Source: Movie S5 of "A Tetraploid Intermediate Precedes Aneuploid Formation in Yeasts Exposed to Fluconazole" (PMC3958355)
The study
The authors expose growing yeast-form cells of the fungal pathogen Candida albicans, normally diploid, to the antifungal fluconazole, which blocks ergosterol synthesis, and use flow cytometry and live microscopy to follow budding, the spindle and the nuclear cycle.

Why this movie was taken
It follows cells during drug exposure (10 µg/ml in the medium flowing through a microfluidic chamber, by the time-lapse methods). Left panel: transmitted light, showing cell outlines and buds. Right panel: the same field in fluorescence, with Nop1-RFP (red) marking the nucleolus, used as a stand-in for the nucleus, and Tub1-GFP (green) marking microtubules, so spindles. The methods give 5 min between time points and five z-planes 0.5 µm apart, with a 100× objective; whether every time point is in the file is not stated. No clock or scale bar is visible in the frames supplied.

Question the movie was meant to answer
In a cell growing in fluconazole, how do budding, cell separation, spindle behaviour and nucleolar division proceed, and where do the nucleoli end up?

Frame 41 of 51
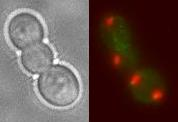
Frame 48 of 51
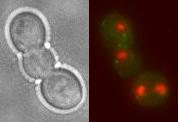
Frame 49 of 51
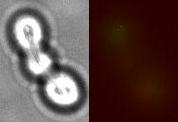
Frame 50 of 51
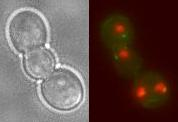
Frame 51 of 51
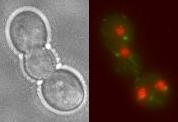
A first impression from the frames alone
After mitosis the daughter's nucleolus migrates to its bud neck and ends in or against the neck plane. Seen: at 41 the daughter's Nop1 body sits well inside the daughter; at 48 and 50 it is progressively nearer the bud neck; at 51 it overlaps, or almost overlaps, the line joining the two neck notches, while its Tub1 focus stays on the daughter side near the wall. Expected: after spindle breakdown a nucleus usually recentres in its own cell. Inference: the neck may still be wide open and the nucleus may be re-entering it, which weakens the septum read from the pale boundary at 48 and 50. If the movement continued, the bud could receive a second nucleus and the daughter be left without one, or the two nuclei could come together. The transmitted-light and fluorescence outlines of the mother coincide, so gross misregistration is unlikely, but a small z offset or a curved septum could mislead.

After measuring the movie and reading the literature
Daughter nucleolus drifts back to its bud neck
In one fluconazole-treated three-cell yeast chain, the nucleolus of the middle cell drifted back over about 50 minutes after division until it lay at the opening to the newest bud; a second chain showed part of the same movement, and what happens next was not filmed.

Movie S5 follows a fluconazole-treated mother and daughter that fail to separate, form one granddaughter bud and divide both nuclei. The first reader saw the middle cell's nucleolus creep back to the granddaughter neck afterwards.

That movement is real in this cell. The nucleolus goes from 10.3 px inside the daughter at frame 41 to 1.2 px at frame 51, about 1.1 um in 50 min by the Fig 5A scale bar. It is uneven: an early drop is nearly undone at frame 46, then the approach is steady. Distance to the other neck grows equally, the two channels align to within 2 px, and the trend survives dropping the focus-shifted frames. At frame 51 the projected body straddles the line.

Two corrections follow. The granddaughter's nucleolus moves neckward too, and the sisters close from 39 to 21 px. The daughter's Tub1 focus does not stay behind; it reaches the neck line.

The counts are small. Approach occurs in 2 of 2 trimeras with this geometry (S5 and S6), arrival at the plane in 1 of 2, crossing in 0 of 2. S6 stops at 6.0 px and its granddaughter nucleolus hardly moves.

Comparators cut both ways. A drug-treated two-compartment bud in S8 shows no approach over about 30 min, and in the printed no-drug cell the mother nucleolus leaves the neck (Fig 4A). So this is not simply what every yeast cell does after mitosis, but one tetraploid and one set of stills cannot show that trimeras or the drug cause it. The two nucleoli left together in the S5 mother also converge, without any neck between them, until about frame 47, so general relaxation may contribute.

Whether the neck is open is untested. The transmitted-light band is present even when the anaphase spindle passes through it, so it is no evidence of a septum. Tubulin signal at the neck at frame 46 hints that it was open then.

The predicted outcome, a second nucleus in the bud and an empty middle cell, is seen in Movie S4, but there the nucleus divided at the neck. It shows the fate is possible, not that this cell takes it.

The paper prints this cell in Fig 5A with both positions visible but, in the passages read, does not comment on the shift. It reports passage through necks and re-fusion of separated sisters. What is left as new is a measured return in two cells, with cause and fate unknown. Staying in the daughter is the likelier end.

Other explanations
(1) General relaxation or random motion after spindle breakdown, with the small middle cell bringing the nucleolus near a neck by chance: about 30%. For: the mother's two nucleoli also converge, the path partly reverses at f46, and n is 2 cells. Against: the mother pair stops closing at about f47 whereas the daughter nucleolus keeps going to f51 with its Tub1 focus.
(2) Nuclear rotation moving the nucleolus without moving the nucleus: about 25% as a contributor; Nop1 marks only the nucleolus. The simultaneous shift of the Tub1 focus argues against rotation alone.
(3) z overlap or a curved neck making the f51 body look as if it straddles the plane: about 20% for that endpoint; it would not explain the trend. Not testable without z-stacks.
(4) Drift, misregistration or changing landmarks: below 5% (trend survives removing the focus-shifted frames).
Final fate, a separate question that the movie cannot answer: stops at a closed or closing septum and stays in the daughter, about 70%; re-enters the granddaughter, about 30%. For staying: S6 stays on its side to the end; the paper reports daughter-granddaughter cytokinesis and puts this very cell in the class with four separate nucleoli. For re-entry: S4 and Fig S4.

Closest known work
Nearest: PMC3958355, the source (opened). Same: trimeras, nucleoli passing necks, re-fusion of separated sisters, and the start and end positions of this cell printed in Fig 5A. Left as new: the measured slow return in S5 and its partial repeat in S6, 2 cells in all.
PMC5797091 (opened, passages): int1 sep7 mutants form similar trimeras with four nuclei in three compartments. Differs: genetic cause; no return of a segregated nucleus in the passages read.
PMC4767323 (opened, passages): C. albicans hyphae, Nop1-YFP; nucleus slowed at the presumptum, and in some branching hyphae the proximal sister migrates into the new branch. Differs: hyphae, no drug, no return of a sister already segregated.
PMC3958336 (not opened): commentary on the source.
PMC4887205, PMC3983083 (not opened, abstract openings only): microtubule contacts with neck and cortex in S. cerevisiae. Bud-neck microtubule capture at cytokinesis is from memory and untested here.

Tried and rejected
Rejected as causes: chain drift, channel misregistration, focus-shifted frames.
Rejected as evidence: the transmitted-light band as a septum (present with a spindle through it); the green step across the neck as closure (already 51 vs 44 at f36 and erratic later).
Withdrawn: my earlier preference for ordinary turning toward the neck in all post-mitotic cells, because S8 and the printed no-drug cell do not show it.
Unreliable and dropped: automatic interior segmentation; S8 distances at f10 and f12, where false notches were picked. One plotting step failed and was rerun.

